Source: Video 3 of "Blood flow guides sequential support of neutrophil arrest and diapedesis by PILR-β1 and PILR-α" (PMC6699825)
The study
The authors made mice lacking either PILR-α (an inhibitory receptor) or PILR-β1 (an activating receptor), both present on neutrophils, and test whether these receptors take part in the interaction of leukocytes with blood vessel walls and their exit into tissue during inflammation.

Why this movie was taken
It is the representative intravital microscopy recording of one vessel in a PILR-β1-/- mouse; companion movies show a wild-type (Video 1) and a PILR-α-/- (Video 2) vessel. TNF-α was injected into the scrotum 2 h before the cremaster muscle was exposed and filmed in the living male mouse. Vessels 20–40 µm in diameter were observed. Single greyscale panel; no fluorescent marker is mentioned for this recording and it looks like transmitted light (not stated). Scale bar 20 µm. 302 frames; the frame interval is not stated and no clock is printed.

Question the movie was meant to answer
How do leukocytes behave in and around an inflamed venule of a mouse lacking PILR-β1?

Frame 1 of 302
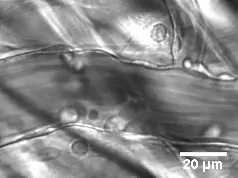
This is a venule in cremaster muscle about two hours after TNF-α, which in other work makes endothelium display selectins, ICAM-1 and chemokines. Neutrophils normally roll on selectins, arrest when chemokine signals activate their β2 integrins, crawl, and then squeeze through endothelium and basement membrane. PILR-α carries inhibitory ITIM motifs and is known to restrain integrin activation, whereas PILR-β1 signals through the ITAM adaptor DAP12. This mouse lacks PILR-β1, so the recording probes whether capture, firm adhesion or exit changes without that activating input.

The vessel is perfused and already recruiting: erythrocytes move fast enough to blur into streaks along a lumen roughly 30 µm wide, while several bright, rounded cells of about 7 µm stay sharp enough to resolve against the endothelium. Two sit close together on one wall, another lies farther along it, and a small cluster projects from the opposite wall. They are probably neutrophils, the main early responders to TNF-α, but nothing labels them. The smaller dark disc between the two neighbours may be an erythrocyte in slow near-wall flow. Round cells outside the vessel on both sides could be leukocytes that have already emigrated, or resident cells. One frame cannot separate rolling from arrest; displacement in later frames will.

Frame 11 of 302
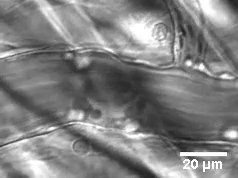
The leukocytes on one wall are now clearly moving along the endothelium while staying in contact with it, all the same way and each at its own pace. After allowing for slight tissue movement, the leading cell advances about 7 µm in fairly even steps. The middle cell covers about 5 µm, mostly in the second half, and the rearmost only about 2 µm. Their rounded shape and shared direction, probably downstream, fit slow rolling, in which selectin bonds break at the rear as new ones form in front and β2 integrins add drag. Without a frame interval, crawling is not excluded. Initial capture evidently does not require PILR-β1.

The cluster on the opposite wall shifts only about 1 µm, so it may be more firmly held. Granular material behind the middle cell could be membrane tethers or another cell out of focus. The small dark disc barely moves, so it is held in place rather than drifting in near-wall flow, as I suggested. No cell crosses the wall.

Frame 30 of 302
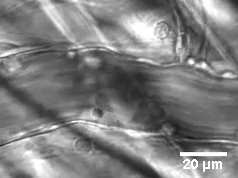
Leukocytes continue to roll along the endothelium at cell-specific speeds, with fresh cells arriving from upstream. The leading cell leaves the field downstream. The middle cell travels about 16 µm in steady steps, somewhat faster per frame than before, and stays next to the wall. A new granular, rounded cell enters along the opposite wall and moves the same way, so the shared direction is very likely that of flow. This even, flow-directed motion favours rolling over crawling, and both walls support it without PILR-β1.

The rearmost cell rolls more slowly, by about 4 µm, and slides beneath the held dark disc, so their outlines merge. Its continued advance gives no sign that it is spreading or adhering more firmly. The opposite-wall cluster needs correcting: its larger cell advances about 3 µm beyond tissue drift while its smaller partner stays put, so only the latter looks firmly held. The rounded cells outside the vessel keep their positions, and no leukocyte visibly crosses the wall.

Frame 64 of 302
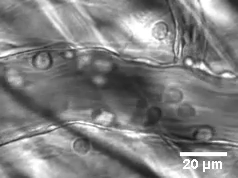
Leukocyte rolling now extends around much of the vessel's circumference. Besides the cells at the two side walls, several round cells that overlie the lumen move slowly downstream while erythrocytes still streak past, so they are probably bound to the vessel surface facing or opposite the objective. Their darkness may come from focus, so the held dark disc need not be an erythrocyte.

The middle cell advances another 16 µm or so, but at roughly half its earlier per-frame speed. Longer-lived selectin bonds or added β2-integrin drag could slow it, though local shear may also differ. The granular newcomer on the opposite wall rolls about 14 µm, ending rounded and sharp, and another cell enters behind it. In the cluster, the larger cell creeps roughly 5 µm while its small partner stays fixed.

The rearmost cell emerges from beneath the held disc after about 7 µm, keeping much the same slow pace, so it is neither stuck to that disc nor spreading. Rolling persists without PILR-β1, with little clear new arrest and no visible exit.

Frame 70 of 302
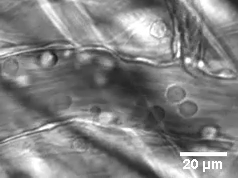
Rolling continues without a clear switch to arrest over these six frames. Once tissue drift is allowed for, the granular cell on one wall and the middle cell on the other each advance about 3 µm in small steps, so the middle cell keeps its reduced pace rather than slowing further, as expected if selectin bonds still break at the rear as fast as they form in front. Another round cell arrives from upstream.

The cells overlying the lumen creep only about 1.5–2 µm downstream while erythrocytes streak past, which supports their attachment to the endothelium. A focus shift now resolves two as smooth discs about 8 µm across, a leukocyte's size. The held small disc is only about 4–5 µm and stays fixed, so a trapped erythrocyte again seems plausible.

The bright cell just past it moves about 1 µm, close to the slow pace it already had, so it shows no new adhesion. The fading extravascular cell has gone out of focus, not migrated; no exit is visible.

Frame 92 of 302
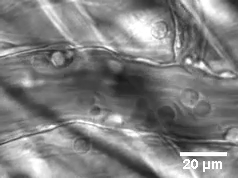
Rolling cells on this endothelium are now slowing by different amounts. The granular cell advances only about 3–4 µm over these 22 frames, less than half its earlier per-frame speed, and most of that comes in the first half. It slows as it meets a small bright body fixed to the wall, probably the firmly held partner from the cluster. β2-integrin bonds may be accumulating, or the obstacle and weaker local shear may be braking it. A second round cell comes up behind, rolling about 12 µm, so the same wall still permits faster rolling.

The middle cell keeps its pace, about 9–10 µm, and reaches the edge of view. Two touching discs over the lumen travel together about 6 µm, each presumably gripping endothelium. The bright cell beyond the fixed small disc moves about 3 µm, a little slower than before but still rolling.

Without PILR-β1, leukocytes still slow, but lasting arrest is unproven and no exit is visible. The faded extravascular cell returns to focus in place.

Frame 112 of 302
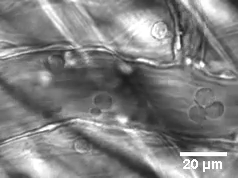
Slow rolling goes on in a stop-and-go pattern, and the granular cell now shows that its braking was reversible. It stays almost still against the small fixed body for about half of the interval, then slips roughly 5 µm past it in a few frames and pauses again with a less rounded outline. Release argues against stable β2-integrin arrest; the obstacle or short-lived bond clusters probably held it. The round cell behind rolls about 6–7 µm and closes up on it.

Over the lumen, a single disc catches up with the touching pair, covering about 13 µm, with a late spurt, against the pair's 5–6 µm, and the three end in contact. In other work, leukocytes bind one another through L-selectin and PSGL-1, but a faster roller meeting slower ones would look the same. Another disc rolls steadily past the fixed small disc, and the middle cell leaves view.

The extravascular cells hold position and no exit is visible, so without PILR-β1 rolling persists while firm adhesion remains largely unseen.

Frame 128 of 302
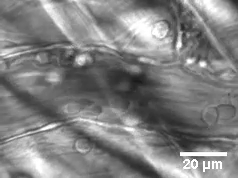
The leukocytes touching over the lumen have partly separated. One disc rolls ahead about 11 µm and reaches the edge of view, while the other two stay in contact and advance only about 5 µm. That uneven release favours a faster roller meeting slower ones over stable leukocyte–leukocyte binding.

On the wall, the granular cell stays nearly still at first, then resumes and gains about 4 µm overall, so its latest pause was also reversible. The round cell behind keeps contact with it and moves a similar distance, now passing the small body, which stays fixed to the wall. Selectin bonds that form and break, with only brief integrin braking, would probably give this. More round cells appear upstream along this wall, so capture continues without PILR-β1.

The disc beside the fixed small one rolls on by about 7–9 µm and blurs out of focus. The extravascular cells hold position, and neither lasting arrest of a rolling cell nor exit is visible.

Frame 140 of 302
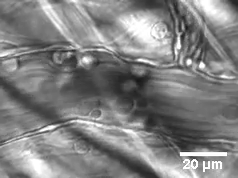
Rolling still brakes at one particular place on the wall. The next round cell covers about 5 µm in the first four frames, then only about 2 µm in the remaining eight as it closes on the small fixed body and the dark round cell beside it. Because an earlier cell slowed at the same spot, a local cause, such as crowding, disturbed flow or adhesive endothelium, now seems likelier than integrin activation in that cell alone. The bright cell just downstream stays almost still, then slips about 2 µm late on, so its hold also gives way. Another round cell enters upstream, so recruitment continues without PILR-β1.

Over the lumen, the rear cell of the touching pair closes on the front one, then only one disc remains visible. The other may have rolled out or detached, but a focus shift could hide it. The small disc stays trapped as a roller creeps toward it. No leukocyte crosses the wall, and the extravascular cells stay in place.

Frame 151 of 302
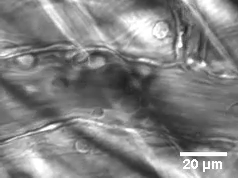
The brake at this spot on the wall is only partial. The bright cell just downstream of the small fixed body now moves on steadily, about 3.5 µm, without pausing again, and lengthens along the wall. Rolling neutrophils can stretch under shear, and early spreading could look similar, but continued travel argues against firm β2-integrin arrest. A focus shift may add to the change.

The round cell behind it and its dark neighbour overlap at the fixed body, and in the second half one rounded outline emerges downstream and reaches the bright cell. Which cell this is stays unclear, but the site still lets leukocytes through, so temporary crowding or locally adhesive endothelium fits better than lasting capture.

The newest arrival rolls evenly about 6 µm, so without PILR-β1 selectin-type rolling still refills this wall. A large disc over the lumen creeps out of view downstream, while the small trapped disc stays put. The extravascular cells hold position, and no cell visibly crosses the wall.

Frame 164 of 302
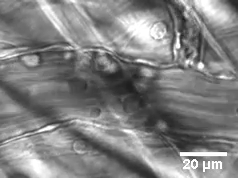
Leukocytes are queueing along the inflamed wall, but the queue still moves, so crowding brakes rolling without stopping it. The bright cell past the small fixed body covers about 5 µm, mostly in the middle of the interval, then pauses. The cell behind closes on it until their outlines overlap. Another slow round cell lies between the fixed body and the bright one, but a pale granular patch that stays put where a tissue fibre crosses the wall blurs it and is not itself a held cell. The next arrival rolls only about 3 µm, half its earlier per-frame speed. Contact between cells and short-lived β2-integrin bonds could both slow them.

Speeds differ over the lumen too. One disc rolls about 8 µm, while another, now in focus further downstream, moves only about 1–2 µm as erythrocytes streak past. It lies against a second small dark disc that has kept its place since about frame 42, so that obstacle may be holding it. Firm adhesion without PILR-β1 is the alternative, and the cell needs following for longer.

Granular texture beside the wall downstream keeps changing, perhaps from blood cells in a small side branch. It is not evidence of exit, and the extravascular cells stay put.

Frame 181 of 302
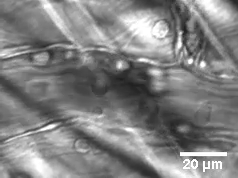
Braking remains patchy and reversible: most leukocytes keep rolling, and those that had paused let go. The slow round cell past the small fixed body creeps roughly 3 µm, its outline partly hidden by the pale patch that stays in place there, so it is not arrested. The bright cell ahead of it creeps, then slips nearly 3 µm late in the interval, so its pause was also reversible. The next arrival upstream keeps its slow pace, advancing about 4 µm.

Elsewhere rolling is steady: a cell near the opposite wall advances about 8 µm, and a disc over the lumen about 8 µm past the still-trapped small disc. A faster, oval cell comes into focus downstream, perhaps deformed by shear.

My candidate for firm adhesion over the lumen moves less than 1 µm for eleven frames, then overlaps the second small fixed disc and rolls about 3 µm past it in the next six. It was braked, probably against that obstacle, rather than locked by β2 integrins. Without PILR-β1, rolling clearly continues, stable arrest remains unproven and no exit is visible.

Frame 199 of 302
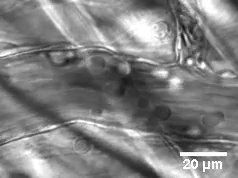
Rolling speeds now span more than tenfold on one wall. A small round cell, about 5 µm across, emerges from beside the bright cell past the small fixed body, probably the one that had overlapped it. It rolls about 4 µm in three frames, jumps about 14 µm in the next two, then runs past the side-branch mouth and out of view by frame 196. Over those 13 frames it averages about 3 µm per frame, so its bonds have largely failed, while its neighbours, which probably also engage β2 integrins, barely move.

The bright cell it left stays nearly still, then slips slightly, and the round cell behind creeps about 3 µm. The next arrival upstream speeds up in the second half, covers about 7 µm and reaches the small fixed body. Two bright cells farther down this wall separate: one advances about 7 µm, the other about 2–3 µm, so bond number or local shear probably differs between neighbours.

Over the lumen, the disc I suspected of adhering rolls on by about 5 µm. The oval cell moves only about 3–4 µm while changing shape, so "faster" no longer fits; shear or early polarisation could deform it. The extravascular cells hold position, and no exit is visible.

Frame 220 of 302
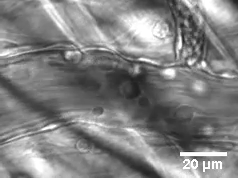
Every leukocyte I can follow is still moving, so rolling without lasting arrest remains the dominant behaviour in this PILR-β1-deficient venule. The large disc over the lumen that had paused earlier rolls about 9–10 µm in even steps, which removes my best candidate for firm adhesion. The oval cell ahead rolls out of view downstream.

Along the wall, the arrival at the small fixed body keeps moving and covers about 6 µm, so the braking site does not hold it. The two bright cells farther down keep separating, at about 10 µm and 3–4 µm. Neighbouring cells probably differ in selectin-bond number, integrin drag and local shear.

Another dark disc creeps only about 3 µm as it comes close to the second small fixed disc, the same obstacle that the large disc had paused against. At 4–5 µm across, that small disc is more likely another trapped erythrocyte than an arrested neutrophil. The extravascular cells hold position, and no exit is visible.

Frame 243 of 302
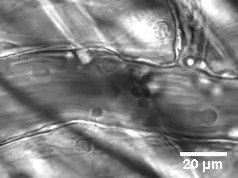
Stop-and-go rolling still dominates. On the wall downstream, the slower of the two bright cells creeps about 3 µm over the first 11 frames, covers about 11 µm in the next eight, then slows again. The cell ahead gains only about 8 µm, so the pair closes up and their earlier separation was not a lasting speed difference. Each leukocyte probably shifts between speeds as selectin bonds and short-lived β2-integrin contacts form and fail.

The large disc over the lumen rolls another 10 µm, slowing slightly, and a bright cell by the opposite wall reaches the edge of view. At the braking site, one cell slips about 4 µm past the small fixed body, then stays nearly still. Its blocky outline lines up with a fibre crossing the wall, so it is not evidence of exit.

Both trapped small discs stay put. Two bright bodies at the side-branch mouth also hold position; they could be adherent leukocytes or refraction at the wall. Without PILR-β1, lasting arrest remains unproven.

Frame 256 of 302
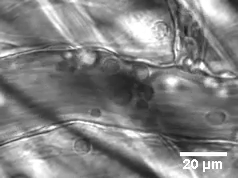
Incoming leukocytes slow gradually, not abruptly, as they reach the braking site. A disc arriving from upstream covers about 5 µm in the first six frames and slightly less over the next seven, as it draws level with the small fixed body but farther inside the lumen. The bright cell just beyond gains under 2 µm, and the slow round cell ahead of it about 2 µm, so a loose, moving queue persists. The bright cell, now rounded and granular, clearly lies inside the lumen, further evidence against exit. Crowding or locally adhesive endothelium still fits, with short-lived β2-integrin bonds probably adding drag.

Elsewhere rolling continues. Another bright cell downstream brakes in open space, so crowding cannot explain every slowdown. The bright pair ahead moves together by about 3 µm. The large disc rolls about 4–5 µm and becomes oval along the flow, probably through shear stretching, though a focus shift could contribute.

The bodies at the side-branch mouth and the trapped small discs stay fixed. Without PILR-β1, slow rolling persists, with no visible exit.

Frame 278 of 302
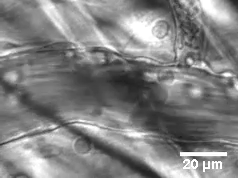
Slow rollers that had braked now release and speed up, which fits reversible bonds better than integrin-locked arrest. The bright cell that slowed in open space gains only about 3 µm over the first 11 frames, then about 7 µm over the next 11. The leukocyte behind it, along the wall, does much the same. Its outline lengthens as it lets go, then resolves into a round cell with a bright body behind it, so either it stretched or two overlapping cells are pulling apart. A local rise in shear could explain both releases, but a disc over the lumen keeps an even pace of about 3 µm in each half, so failing selectin bonds or short-lived β2-integrin contacts are at least as likely.

The large oval disc rounds up before rolling out of view, so its elongation was transient. The cell past the braking site stays nearly still for most of the interval; a late focus shift hides whether it then slips forward. Another bright cell appears upstream.

One fixed body at the side-branch mouth, now sharper, is only about 4 µm wide, which weakens the adherent-leukocyte reading. No exit is visible.

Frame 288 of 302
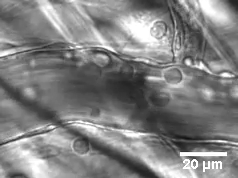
Leukocytes on the same endothelium keep changing speed independently. The wall cell that released in the last interval rolls about 3.5 µm in seven frames, then gains less than 1 µm in the next three. It is now round and lies wholly inside the lumen, while the bright streak behind it still reaches back to where the two were together; a second cell, a trailing membrane tether or refracted light could give this. The bright cell ahead keeps rolling and gains about 5–6 µm, while a dark disc over the lumen slows to roughly 1.5 µm. With neighbours speeding and slowing out of step, a vessel-wide shear change is unlikely; local selectin bonds and brief β2-integrin contacts probably set each pace.

The cell past the braking site, now clearly resolved, has crept about 2 µm, so it is slow but not arrested. It is smooth and oval rather than flattened, and earlier cells paused here before leaving. Another bright cell rolls in upstream. Without PILR-β1, capture and slow rolling continue with no visible exit.

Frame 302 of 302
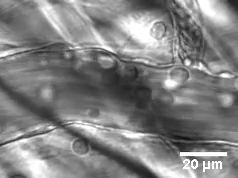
Slow, reversible rolling persists to the end. The wall cell that had just stalled moves on about 3 µm and reaches the side-branch mouth without entering it. The bright body behind it, which had lagged, advances about 7 µm in the last nine frames and comes to lie beside it. Because it moves on its own, it is more likely a second leukocyte than light refracted around the first. The cell past the braking site creeps about 2 µm, further evidence against firm arrest. A bright cell downstream covers about 8 µm, quickest in the first five frames, and one upstream rolls a similar distance more evenly. Selectin bonds, with brief β2-integrin drag, probably still set each pace.

Elongated, shifting dark forms between the side branch's walls support my reading that its changing texture is blood cells.

Over this recording, leukocytes lacking PILR-β1 are captured, roll slowly and pause, but I see no lasting arrest of a followed roller and no exit. Whether this differs from normal requires comparison with wild-type and PILR-α-deficient vessels; the extravascular cells' origin remains unknown.

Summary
In this TNF-α-inflamed venule, the endothelium captures leukocytes, probably mostly neutrophils, from fast-flowing blood and lets them travel slowly along its surface. Selectin bonds that break behind the cell and form ahead, with brief β2-integrin drag, are the likely mechanism; the movie shows the motion, not the molecules. There is no clock, so times are frame numbers.

Cells are already on both walls at frame 1, and by frames 11–30 they are clearly rolling downstream. By frame 64 others overlie the lumen while erythrocytes still streak past. From frames 92 to 199 several cells slow, queue and release near a small body fixed to one wall. One small round cell breaks away there at frame 183 and covers about 43 µm in 13 frames, while its neighbours creep. Speeds keep shifting from cell to cell through frames 220–302: two slowed cells speed up together by frame 278, and neighbours are out of step by 288. New leukocytes keep arriving. The round cells outside the vessel stay in place throughout, so their origin is unknown.

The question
The movie answers this partly. In this PILR-β1-deficient mouse, leukocytes are captured and roll slowly, mostly about 0.2–0.6 µm per frame, with reversible pauses. Even slow cells keep going: one present at frame 1 travels about 70 µm and nears the edge of view by frame 243. No roller that I could follow arrested for good. The best candidate, over the lumen at frame 164, lay against a small fixed disc and rolled past it from frame 175. A small cell-like body stayed on the wall throughout, but its identity is uncertain. I saw no leukocyte cross the wall, though exit out of focus or after filming could be missed.

Cells in the companion clips move farther per frame (medians about 1.4–1.5 µm in wild type and 0.8–1.0 µm in PILR-α-deficient, against about 0.4 µm here). If the frame intervals match, rolling is slower in this vessel. But the interval is not stated, flow is not matched and each clip is one vessel, so whether losing PILR-β1 changes rolling, adhesion or exit needs quantification across mice.

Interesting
1. Successive rollers slow at one wall site and stay slow, near 0.2 µm per frame, over roughly the next 20–30 µm (frames 80–302). Endothelium there may be more adhesive, or the fixed body and crowding may obstruct them. I am confident of the repeated slowing, but not of its cause. In vivo labelling of ICAM-1, P- and E-selectin, with near-wall flow mapping, could separate these.

2. A 4–5 µm disc stays beside one wall throughout while blood and leukocytes pass, and a second holds its place from about frame 42. A leukocyte paused against the second (frames 139–175), then passed it. They may be trapped erythrocytes. Persistence is clear, identity uncertain. TER-119, CD41 and Ly6G labelling would identify them.

3. Individual rollers switch between slow and faster motion, including away from the braking site (frames 256–288). This could reflect brief integrin engagement or uneven shear. I am fairly confident that the switching is real, since it survives correction for tissue drift, although focus still limits tracking. Blocking LFA-1 or Mac-1 while tracking labelled neutrophils and local flow, in mutant and wild-type mice, would test it.

